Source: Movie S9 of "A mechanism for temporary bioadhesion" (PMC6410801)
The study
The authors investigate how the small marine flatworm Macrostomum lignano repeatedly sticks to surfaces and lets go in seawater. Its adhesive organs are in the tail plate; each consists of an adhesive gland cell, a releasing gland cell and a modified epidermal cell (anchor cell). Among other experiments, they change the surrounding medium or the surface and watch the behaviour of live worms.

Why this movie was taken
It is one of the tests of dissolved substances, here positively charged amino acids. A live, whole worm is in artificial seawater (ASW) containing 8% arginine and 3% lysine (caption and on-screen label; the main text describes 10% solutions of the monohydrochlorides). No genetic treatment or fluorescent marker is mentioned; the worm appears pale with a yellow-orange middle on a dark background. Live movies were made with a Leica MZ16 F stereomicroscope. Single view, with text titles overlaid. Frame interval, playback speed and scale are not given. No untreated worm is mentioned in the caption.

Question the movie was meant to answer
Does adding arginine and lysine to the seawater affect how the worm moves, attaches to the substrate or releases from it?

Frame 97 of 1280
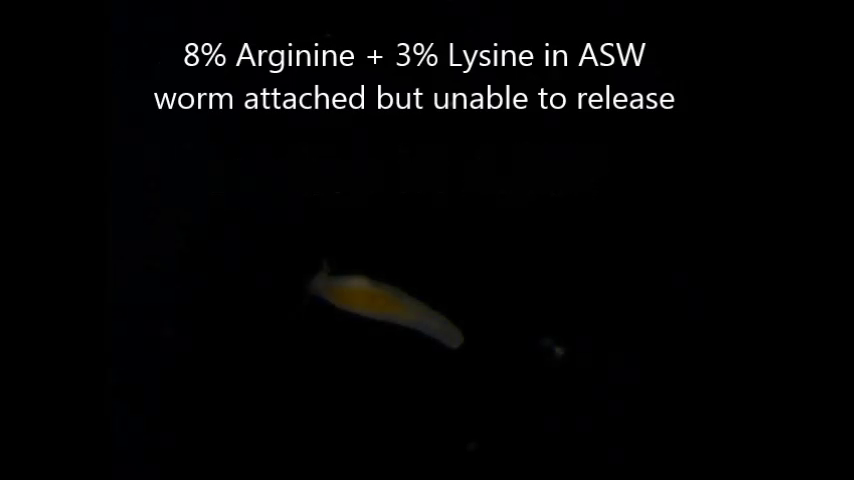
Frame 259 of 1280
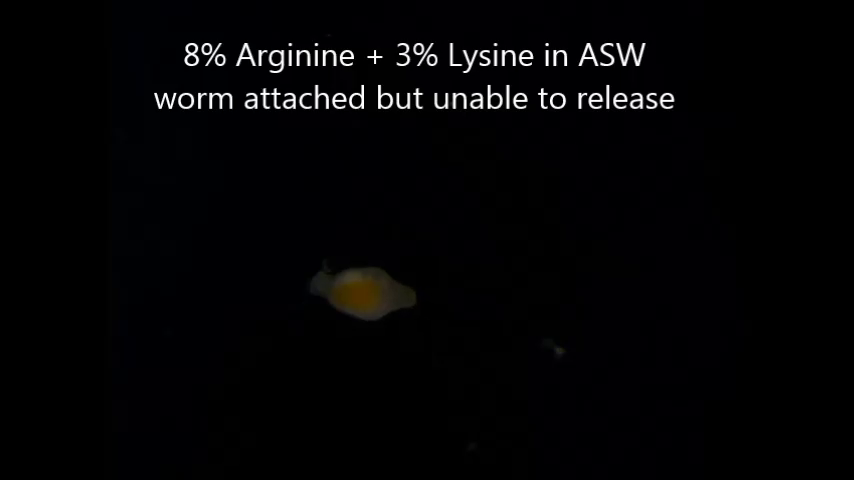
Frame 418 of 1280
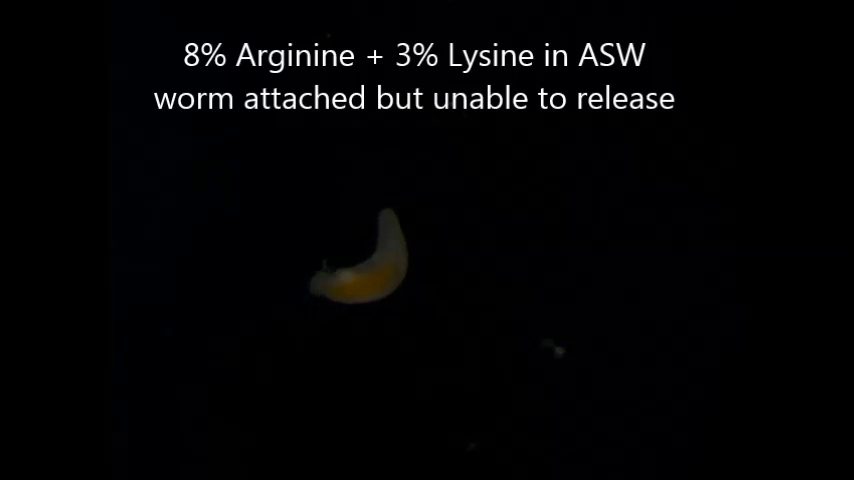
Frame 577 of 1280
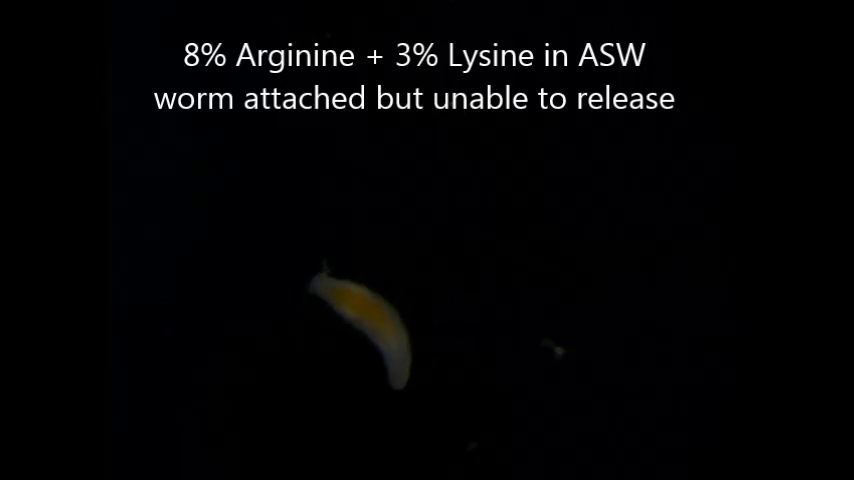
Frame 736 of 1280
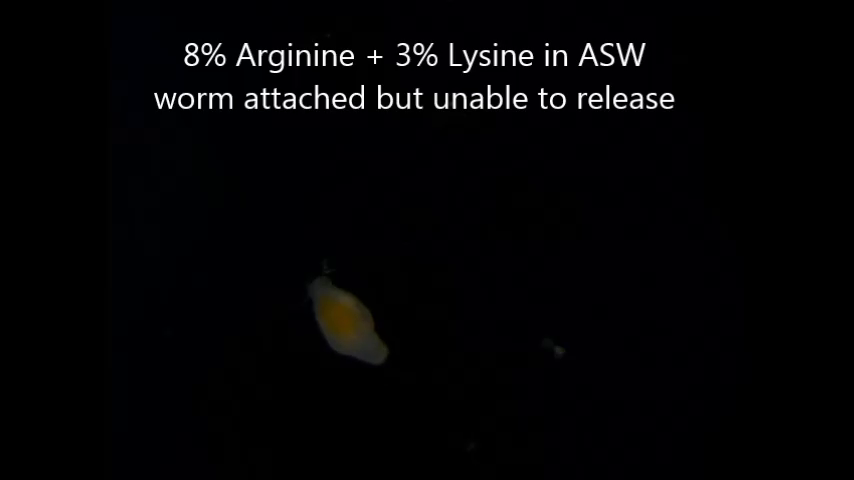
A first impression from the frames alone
The bond swivels: the trunk turns through a very wide angle about one spot and the tail neither slides nor lets go. Seen: the trunk points to one side of the tail (444-480), the opposite side (588-736), back again (841-950), and finally to a new direction beyond its earlier range (1131-1276). The tail stays at essentially the same spot, and the separate stationary speck shows that the view is fixed. Known: more than a hundred adhesive organs, each with its own anchor cell, are spread over the plate. Inference: if all of them were bonded, the plate should resist turning. The freedom to swivel suggests that only a small cluster or one edge is still bonded, or that the glue or the tail stalk yields in torsion. Release could then be partly completed, with a few organs failing, rather than blocked everywhere. The single label 'unable to release' does not separate these cases.

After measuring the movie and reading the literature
Stuck worm swings its body around its tail
A flatworm that cannot let go swings its body through almost half a circle around its stuck tail; in an untreated worm of the same study the whole adhesive rim stays put during smaller swings, so swinging alone does not show that only a few adhesive organs are still bonded.

What is not settled comes first. No movie or figure shows which adhesive organs hold a worm stuck in arginine and lysine, so the first reader's question about partial release cannot be answered here, and this is one worm.

The swing itself is real. The view is fixed and uncut. The trunk turns through 147 degrees about the tail, and through 130 degrees when measured just in front of the tail tip. The tail holds its place: one patch is occupied in nearly all frames before and after the large final turn, and tail extents shift by at most about 8 px between phases in which the trunk is clear of that side.

The reader argued that a plate bonded by over a hundred organs should resist turning, so free swinging suggests few bonds, or yielding glue, or a yielding tail. Movie S1 tests the premise in one untreated, squeezed worm whose papillae are visible. I matched the whole adhesive rim with rotated templates, a measure that recovered known rotations of up to 30 degrees. In 30 of 37 sampled frames the fit was usable. The rim turned by at most 8 degrees in 29 of these, and by 12 degrees in the last, just before release, while the trunk border swung from -17 to +44 degrees. A broad attached rim therefore allows swinging; the soft tissue in front of it bends. This does not reach the angles of S9, nor does it use the same medium.

One measurement goes the other way. In S9 the outline of the tail tip turns about 40 degrees while the trunk turns about 90. This is more than in S1. It could be the flank folding over a still rim, or a true partial turn of the plate with some organs loose. At about 25 px across the tail, I cannot tell.

Wide swinging is not special to arginine and lysine. In Movie S7, magnesium chloride, the trunk visits 33 and 30 of 36 directions in its two clips, about a tail that looks held.

The paper says these worms move normally or strongly without release, plots release percentages and models a single organ. Its footprint panels come from other conditions and Table S1 has no arginine or lysine row. Nothing I read measures the pivot.

I favour a flexible tail, about 70%, with a reduced or partly peeled bond at about 20%. The behaviour is visible in the source movies and ordinary; only the question of how many organs remain bonded is open.

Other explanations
(1) Only a cluster or one edge remains bonded, so the plate turns or peels partly. For: S9 outline turn of about 40 deg. Against: tail keeps its place; no organ is resolved. About 20%. (2) All organs bonded and the glue yields in torsion. For: the same outline turn. Against: S1 rim barely turns, but in plain seawater and over smaller swings. About 7%. (3) Drift or splicing: excluded by speck and frame differences, about 1%. (4) Held by debris: a wisp touches the tail corner early, but stays while the tail draws away after about frame 600 and remains attached, about 2%. The reader's own list included a yielding tail stalk; that branch is the one favoured here. The headline that the bond itself swivels, and release partly completed, are not shown.

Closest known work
Nearest: PMC6410801 (source, opened): shows attached worms, treated and control, swinging about a fixed tail; says strong movements without release. It does not measure angle or plate rotation. PMC4016567 (opened, passages): about 130 organs in a horseshoe, papillae slightly stretched when attached; no pivot measurement in what I read. PMC8621496 (opened, passages): anatomy and proposed release; no pivot measurement in what I read. PMC6745481, PMC9229212 (not opened): adhesion proteins of other flatworms. Left as new: only the angle and rim-rotation numbers, a small addition.

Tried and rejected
First script ran out of memory; first crop missed the tail. S7 summed angles (548 and 294 deg) dropped: folding over the anchor causes false jumps, and clip-1 anchor occupancy was only 0.79. S1 fixed-patch matching: upper corner within 4 px in only 10 of 17 frames, off by up to 21 px in others, lower corner within 4 px in 3 of 17. S1 multi-patch rotation rejected because it failed its positive control (read 20 deg as 2 deg). Replaced by rotated whole-rim templates that passed; upper-half-rim fits reached 16 deg in frames with poor or edge matches. Possible body roll at 1114-1168 not pursued.

